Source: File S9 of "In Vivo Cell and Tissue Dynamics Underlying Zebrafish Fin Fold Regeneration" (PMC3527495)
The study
The authors amputate the tail fin fold of zebrafish larvae at 2 days post-fertilization (dpf) and use live confocal imaging to follow epidermal and mesenchymal cells during regeneration, compared with uncut fin folds.

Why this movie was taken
It is the uncut control for the mesenchymal cell movies. The larva is 2 dpf, anaesthetised and not amputated, and carries two transgenes. Green is osteopontin:eGFP, which labels the fibroblast-like mesenchymal cells of the fin fold. Red is EF1α:mKO2-zCdt1, a nuclear marker of cells in the G0-G1 phase of the cell cycle; it is not limited to mesenchymal cells. Single panel, maximum intensity projection of confocal z-stacks (40× oil objective), registered afterwards to correct for non-specific movement. One frame every 5 min for about 6 h; the printed clock runs from 30 to 385 min. The paper does not say what zero means for this uncut larva. Scale bar 50 µm.

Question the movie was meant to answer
How do the positions and shapes of the labelled mesenchymal cells behave over about 6 h in an uncut fin fold?

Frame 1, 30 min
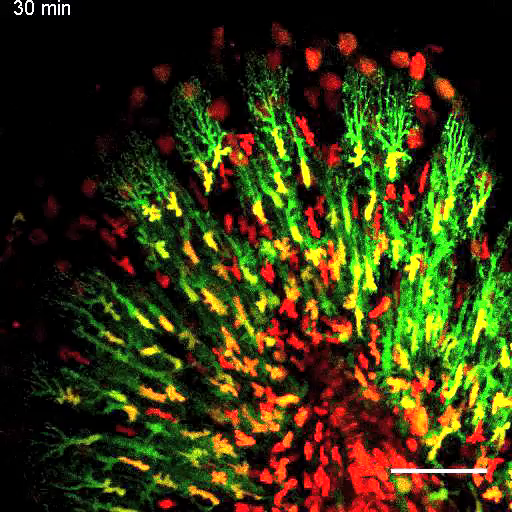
The tail fin fold of this 2 dpf larva is a thin double sheet of epidermis with fibroblast-like mesenchymal cells in the space between. In zebrafish fin folds generally, these cells migrate out from the body axis along actinotrichia, stiff collagen-rich fibres that radiate toward the margin and that the cells help maintain. The fibres are unlabelled here, but the fan-like alignment of the osteopontin:eGFP cells probably follows them.

The mesenchyme has already colonised much of the fold and is strongly polarised. The most distal cells keep their bodies and nuclei on the proximal side and send finely branched processes toward the margin, stopping short of a rim without eGFP cells. Cells further in are elongated along the same radial axes and crowd together toward the body. Many contain Cdt1-positive nuclei, placing them in G0-G1. The rounder Cdt1-only nuclei at the rim are probably epidermal, while the dense group at the base probably belongs to axial tissues of the tail tip. Irregular Cdt1-only nuclei among the mesenchyme cannot be assigned with confidence.

With no amputation, the movie asks how far these cells move or remodel over about 6 h without injury, the baseline for judging regeneration. A single frame cannot yet show whether the branched tips are advancing, exploring or stable.

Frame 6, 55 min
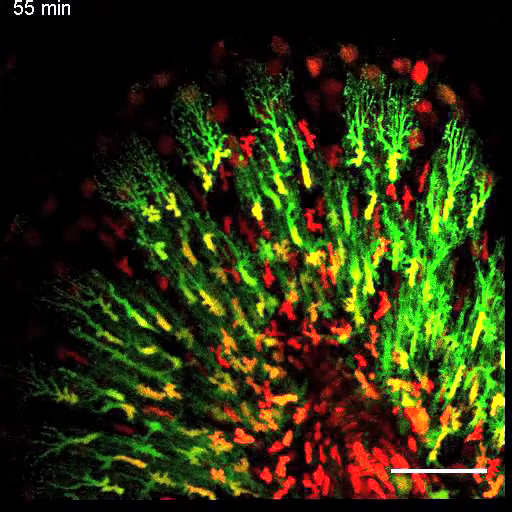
The uncut mesenchyme holds its ground over these 25 min. Recognisable distal cells keep their neighbours, their radial alignment and their bodies on the proximal side of the branches, so none is visibly migrating toward the margin. The main branches also persist, while their finest twigs change slightly. That could be local exploration by the tips, but the differences are too close to frame-to-frame variation to count as outgrowth or retraction. One distal cell near the tip of the fold becomes narrower around its nucleus without leaving its place, suggesting that cells can adjust shape while anchored, probably to matrix or actinotrichia.

The presumed epidermal nuclei at the distal rim shift a few micrometres toward the body, and nearby branch tips partly follow. A slight settling or tilt of the thin fold explains this better than directed migration. Those nuclei also dim together, so a focus change or bleaching is likelier than synchronous loss of Cdt1 on S-phase entry.

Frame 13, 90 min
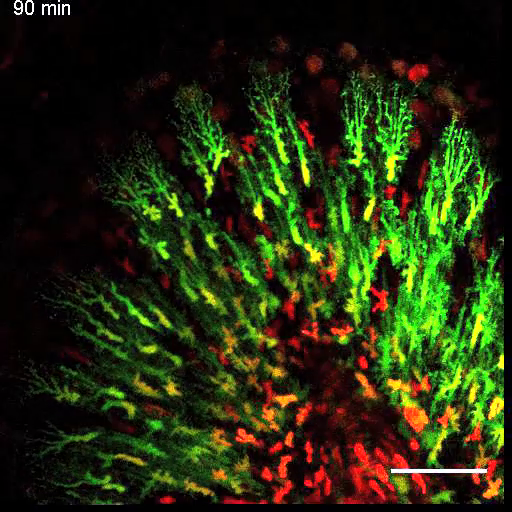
The uncut mesenchyme stays anchored but not inert. Over these 35 min the distal cells keep their nuclei, neighbours and radial axes in place, and the main branches persist, with no net migration toward the margin.

Shape is what changes. One distal cell beside the rightmost large fan loses some of its kink and becomes more slender along the radial axis. Its branches ended in a short fork at 60 min; by 75-85 min thin processes are visible roughly 10 µm nearer the margin, then partly fade again by 90 min. The cell may be extending and withdrawing exploratory processes along actinotrichia. However, a rim nucleus flares into view beside the fan at 75 and 85 min, so a brief change in the depth imaged is an equally good explanation.

Deeper in the fold, a compact Cdt1-only profile becomes star-shaped over about 15 min and stays so without leaving its site. The G0-G1 marker does not identify the cell; its nucleus may be deforming as the cell reshapes or is squeezed. Cdt1 signal weakens broadly, from rim to base, while eGFP holds steady, again favouring bleaching or focus drift over coordinated cell-cycle entry.

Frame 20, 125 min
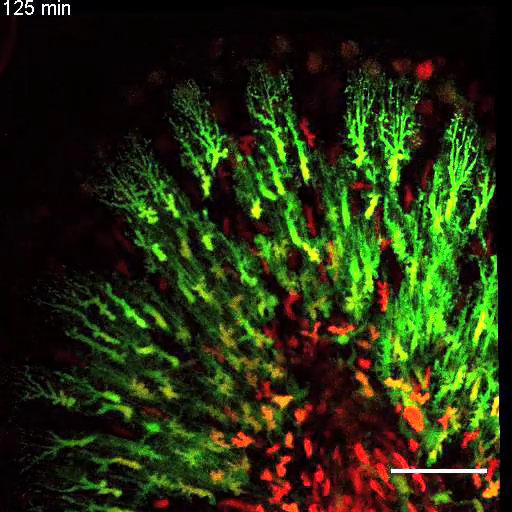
The mesenchyme remains a stable scaffold while another cell crosses it. The distal eGFP cells keep their neighbours and main branches. Those on the left flank shift outward together by about 2 µm, the rest by less, while nuclei near the base barely move, which suggests slight growth or flattening of the fold rather than cells migrating individually.

The clear traveller is a Cdt1-only profile at the base of a forked pair of fans. It sits still and compact until 105 min, flattens across the radial axis by 110 min, passes over or under the neighbouring mesenchymal stem, and by 120-125 min lies about 17 µm to the side, a peak rate near 1 µm/min. Intermediate positions link the steps, so this is one motile, eGFP-negative cell in G0-G1. A leukocyte would fit, since macrophages patrol intact larval tails at 2-3 µm/min [PMC6413720], but nothing here identifies it.

Deeper in, the star-shaped Cdt1-only profile draws in its lobes and lengthens along the radial axis, so its earlier shape was transient. A curved Cdt1-only profile nearer the margin straightens similarly; both may be squeezing between aligned mesenchymal cells. Close by, an irregular, knobbly eGFP cell becomes a more continuous radial strand, a local reshaping without migration.

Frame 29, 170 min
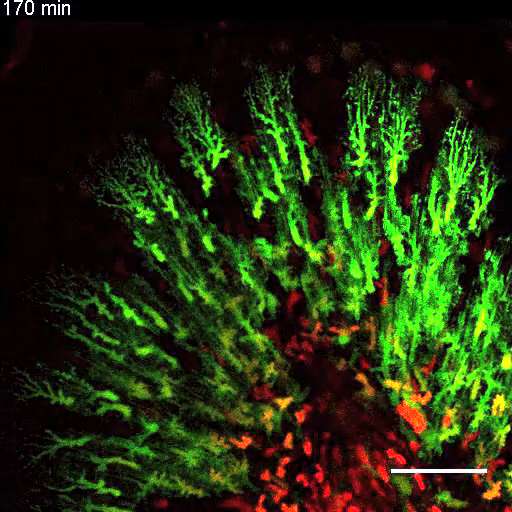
The uncut mesenchyme keeps its architecture for another 45 min. The distal eGFP cells hold their bodies, neighbours and main branches, while only the finest twigs vary. The earlier outward shift does not continue in this interval, so there is no steady growth of the fold here.

The motile Cdt1-only cell keeps going. It creeps another 5-6 µm sideways by 145 min, then turns within about 10 min to lie along the radial axis and begins edging toward the margin, still faintly visible at 170 min. It has travelled about 23 µm across the scaffold while its mesenchymal neighbours stayed put, so it moves independently of them. That keeps a leukocyte plausible without proving it.

Reshaping of other profiles is concentrated near the base. By about 150 min, a compact, irregular Cdt1-positive profile at the proximal edge of the mesenchyme lengthens into a narrow radial bar and stays that way to 170 min, perhaps squeezed between neighbouring cells or aligning with the matrix. Next to the large Cdt1-positive profile, a slender one curves and shifts several micrometres outward, mainly between 140 and 150 min, so it may be motile or simply deforming.

Several mesenchymal nuclei lose Cdt1 signal relative to eGFP as rim nuclei fade too, which bleaching or focus explains better than shared S-phase entry.

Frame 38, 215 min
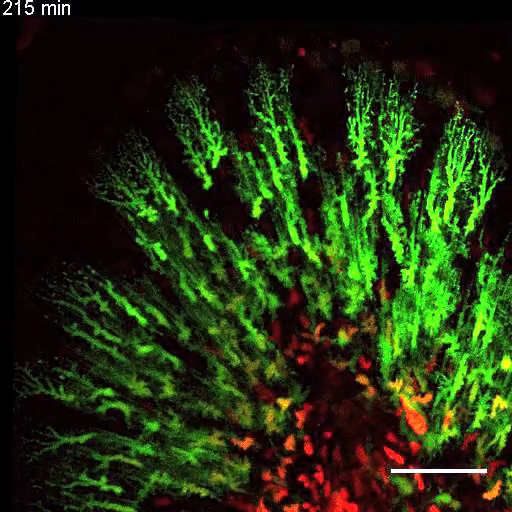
The uncut mesenchyme still shows shape change without travel. Distal eGFP cells keep their bodies, neighbours and radial axes. Within the rightmost large fan, a broad strand beside the main stem narrows into a thin, curved process, mostly from about 200 min, and the fan's tips reach only a few micrometres farther out. Local redistribution of cytoplasm or adhesion is likelier than advance, though changing overlap in the projection could contribute. The motile Cdt1-only cell instead edges about 6 µm farther toward the margin by 205 min.

Near the base, the large oval Cdt1-positive profile tapers into a teardrop between about 180 and 215 min: its body narrows and a neck forms toward the neighbouring eGFP- and Cdt1-positive profiles. A nucleus may be deforming, or several may be lining up. At the proximal edge of the mesenchyme, the Cdt1-positive radial bar shortens and broadens by about 190 min, so its elongation was temporary. Next to it, a transverse Cdt1-positive profile stays extended until about 200 min, then breaks up into shorter pieces. Several overlapping nuclei separating explains this better than a division, since G0-G1 cells carry the signal.

One bright presumed epidermal nucleus at the rim fades steadily to less than half its signal over the interval. S-phase entry is possible, but it had been fading since about 150 min alongside other nuclei, favouring bleaching or focus.

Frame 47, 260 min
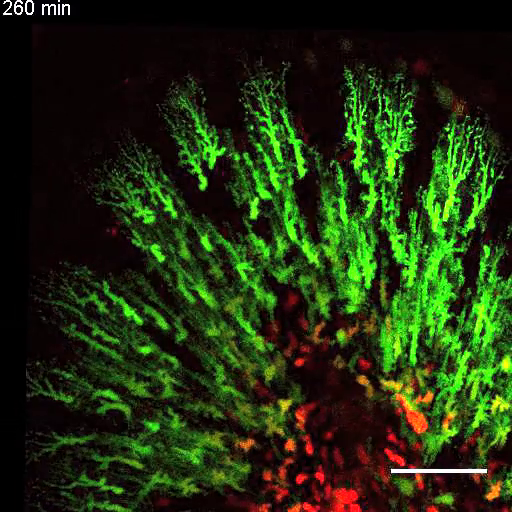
The uncut mesenchyme goes on reshaping its proximal cells while its distal cells stay anchored. The branched distal cells keep their bodies, neighbours and main stems, and their positions differ by only about 2 µm, slightly outward as a group. Missing tips at the edge of the registered field are cropped, not retracted.

The clearest changes are proximal. Proximal to the rightmost large fan, a broad, almost continuous eGFP patch resolves into narrower radial strands with gaps between them, already looking more ragged by 240 min. Below it, one straight strand lengthens toward the body: its proximal end reaches about 8 µm nearer the base by 240-250 min and holds there, while no cell body follows. Next to that strand, an eGFP profile swells into a rounded proximal end by 240-245 min, then tapers to a point by 260 min. Cells are probably redrawing lateral edges and trailing processes along the radial matrix, though changed overlap in the projection could contribute.

Near the base, the large Cdt1-positive profile keeps its teardrop shape and its neck fills in, so that deformation is lasting longer than those of nearby profiles. A slender Cdt1-positive profile between the strands dims in place. With similar fading elsewhere, this is weak evidence for S-phase entry.

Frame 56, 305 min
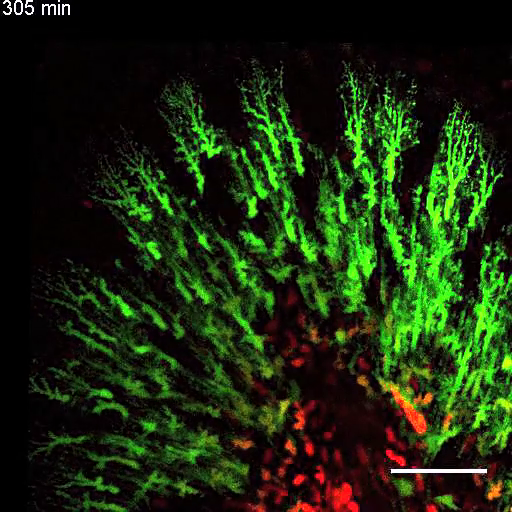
The uncut mesenchyme keeps its arrangement for another 45 min while the whole sheet spreads slightly. Distal eGFP cells keep their bodies, main stems and neighbours, but move outward together, by about 2 µm on the left flank. The rightmost large fan shows sharper terminal twigs reaching about 5 µm farther out, mainly around 295-305 min, while its main stems barely move. The cell could be extending its tips, but faint eGFP haze drops across the whole fold and a rim nucleus beside the fan disappears at the same time, so a focus change is a strong alternative.

Near the base, the large Cdt1-positive teardrop narrows further into a smooth bar about 33 µm long without leaving its site. A neighbouring eGFP- and Cdt1-positive profile at its narrow end, which had lain across its axis, swings into line with it. Two or more nuclei aligning is therefore likelier than one nucleus stretching, though the G0-G1 marker cannot tell these apart.

The radial strands proximal to the large fan partly blend into a broader eGFP patch by about 290 min. Below them, the straight strand that had lengthened toward the body draws its proximal end back about 8 µm, mostly after 285 min. Such a process may probe or let go of matrix while its cell stays put.

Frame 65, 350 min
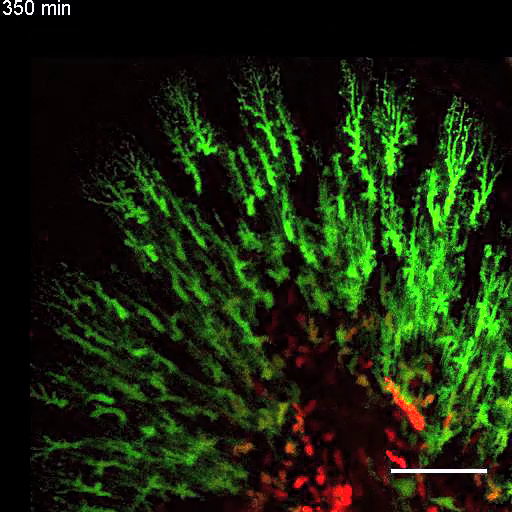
The uncut mesenchyme still remodels without individual migration. The distal eGFP cells keep their neighbours, radial axes and main stems, but the sheet has spread by about another 1%, carrying them outward in step. The rightmost large fan keeps its outer twigs but gains little further reach, so its earlier tip gain did not become sustained outgrowth.

On that fan's inner flank, a broad eGFP region thins from its distal end from about 320-330 min. By 345-350 min it is a blunt process separated from the main stem by a clear gap. Its link to the dense mesenchyme proximally also thins from about 330 min. The cell may be withdrawing side contacts and a trailing process while anchored. However, eGFP dims across the whole fold from 345 min, which would sharpen such gaps, so only the earlier part of the change is firm.

Near the base, the large Cdt1-positive bar stays smooth and elongated, so its straightening has lasted. Beside it, eGFP- and Cdt1-positive arcs close by about 340 min into a ring some 15 µm across around a dim Cdt1-positive core. Cells or processes may be wrapping a neighbour, but overlap in the projection could also draw such a ring. Cdt1 signal fades broadly, still favouring bleaching or focus drift over shared S-phase entry.

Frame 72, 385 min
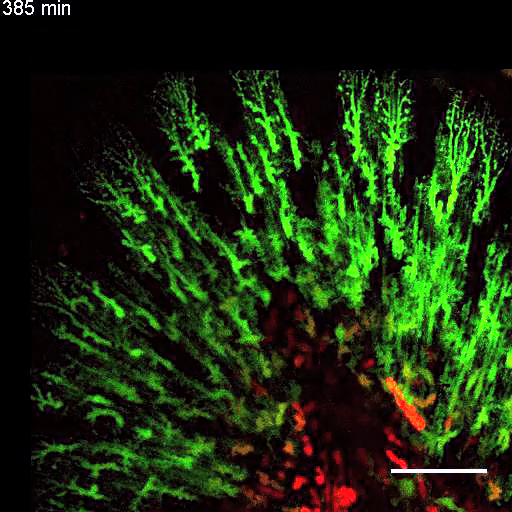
The uncut mesenchyme ends the movie in the same order but slightly spread out. The distal eGFP cells keep their neighbours, main stems and proximal bodies, and move outward together by another 1-2 µm. Since 30 min the labelled sheet has expanded by about 4-5%, most of it after about 230 min, leaving cells on the left flank some 5-10 µm farther out and the others mostly 2-5 µm. Growth or flattening of the fold could carry its cells this way; each cell also stays within a few micrometres of where uniform spreading would place it, so none is migrating on its own.

On the inner flank of the rightmost large fan, the blunt process stays separated from the main stem by a dark gap. Fainter eGFP returns distal to that gap, and the strands just proximal look broader from about 370 min. Cells may be re-spreading lateral edges, but eGFP brightens across the whole fold at the same time, so recovery of the image explains this at least as well.

Near the base, the large Cdt1-positive bar keeps its straightened form, and the ring of eGFP- and Cdt1-positive profiles beside it persists with a clearer outline.

Over about 6 h, then, uninjured mesenchymal cells adjust shape locally, often reversibly, while riding a slowly spreading sheet: the baseline for amputated folds.

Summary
In the uncut fin fold, fibroblast-like mesenchymal cells form a polarised scaffold between two epidermal sheets. Distal cells keep their bodies proximal and send branched processes toward the margin, probably along unlabelled actinotrichia, which mesenchymal pseudopodia are known to grip [PMC7591588]. From 30 to 385 min they kept their neighbours, radial axes and main branches, while fine twigs varied. Proximal cells reshaped more: one straight strand lengthened about 8 µm toward the body by 250 min and drew back from about 285 min. A large basal Cdt1-positive profile tapered from about 180 min into a smooth bar by 305 min and stayed so. One eGFP-negative, Cdt1-positive cell crossed the scaffold, moving about 23 µm sideways between 105 and 145 min before turning toward the margin.

The scaffold was almost static until about 230 min, then spread by 4-5% by the end. Cells on the left flank finished roughly 5-10 µm farther out, while basal nuclei moved 1-2 µm. Cdt1 signal faded from rim to base while eGFP did not, and it faded similarly in the amputated larva's movie, so bleaching, with some focus drift at the rim, is likelier than shared S-phase entry.

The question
The movie answers the question well for distal cells, less so for crowded proximal ones. Distal mesenchymal cells retain their order, orientation and overall branched form throughout. Their positions are not fixed, but neighbours move in step: once uniform spreading is removed, the typical mismatch is about 2 µm, so I see no directed migration of individual mesenchymal cells. Shape changes are local: fine twigs vary, some bodies narrow or straighten, and proximal edges and processes extend, separate and merge. Overlap in the projection limits that last reading, as do fold-wide drops in signal near 300 and 345 min. Depth changes and cropping of several tips by 385 min prevent a firm measure of tip outgrowth. One larva also cannot show how variable this baseline is.

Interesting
1. The mesenchyme spreads as a sheet, along and across the body axis, while basal nuclei stay nearly fixed. I am confident of the displacement. A simple tilt would change mainly one axis, so growth or flattening of the fold is likelier, but the movie cannot separate these. Tracking mesenchyme, epidermis and labelled actinotrichia together in unprojected stacks would test this.

2. A Cdt1-only cell travels through an otherwise anchored scaffold at up to about 1 µm/min, passing a mesenchymal stem without visibly displacing it. The motion is clear; its identity is not. A patrolling macrophage is plausible, since those in intact larval tails average 2-3 µm/min [PMC6413720]. A macrophage or neutrophil reporter would decide.

3. The large basal Cdt1-positive profile changes from an oval to a bar about 33 µm long, which seems large for one nucleus, and a neighbouring profile swings into line at its end. Several nuclei are probably lining up, though one stretching cell remains possible. A membrane marker with a second nuclear marker would decide.

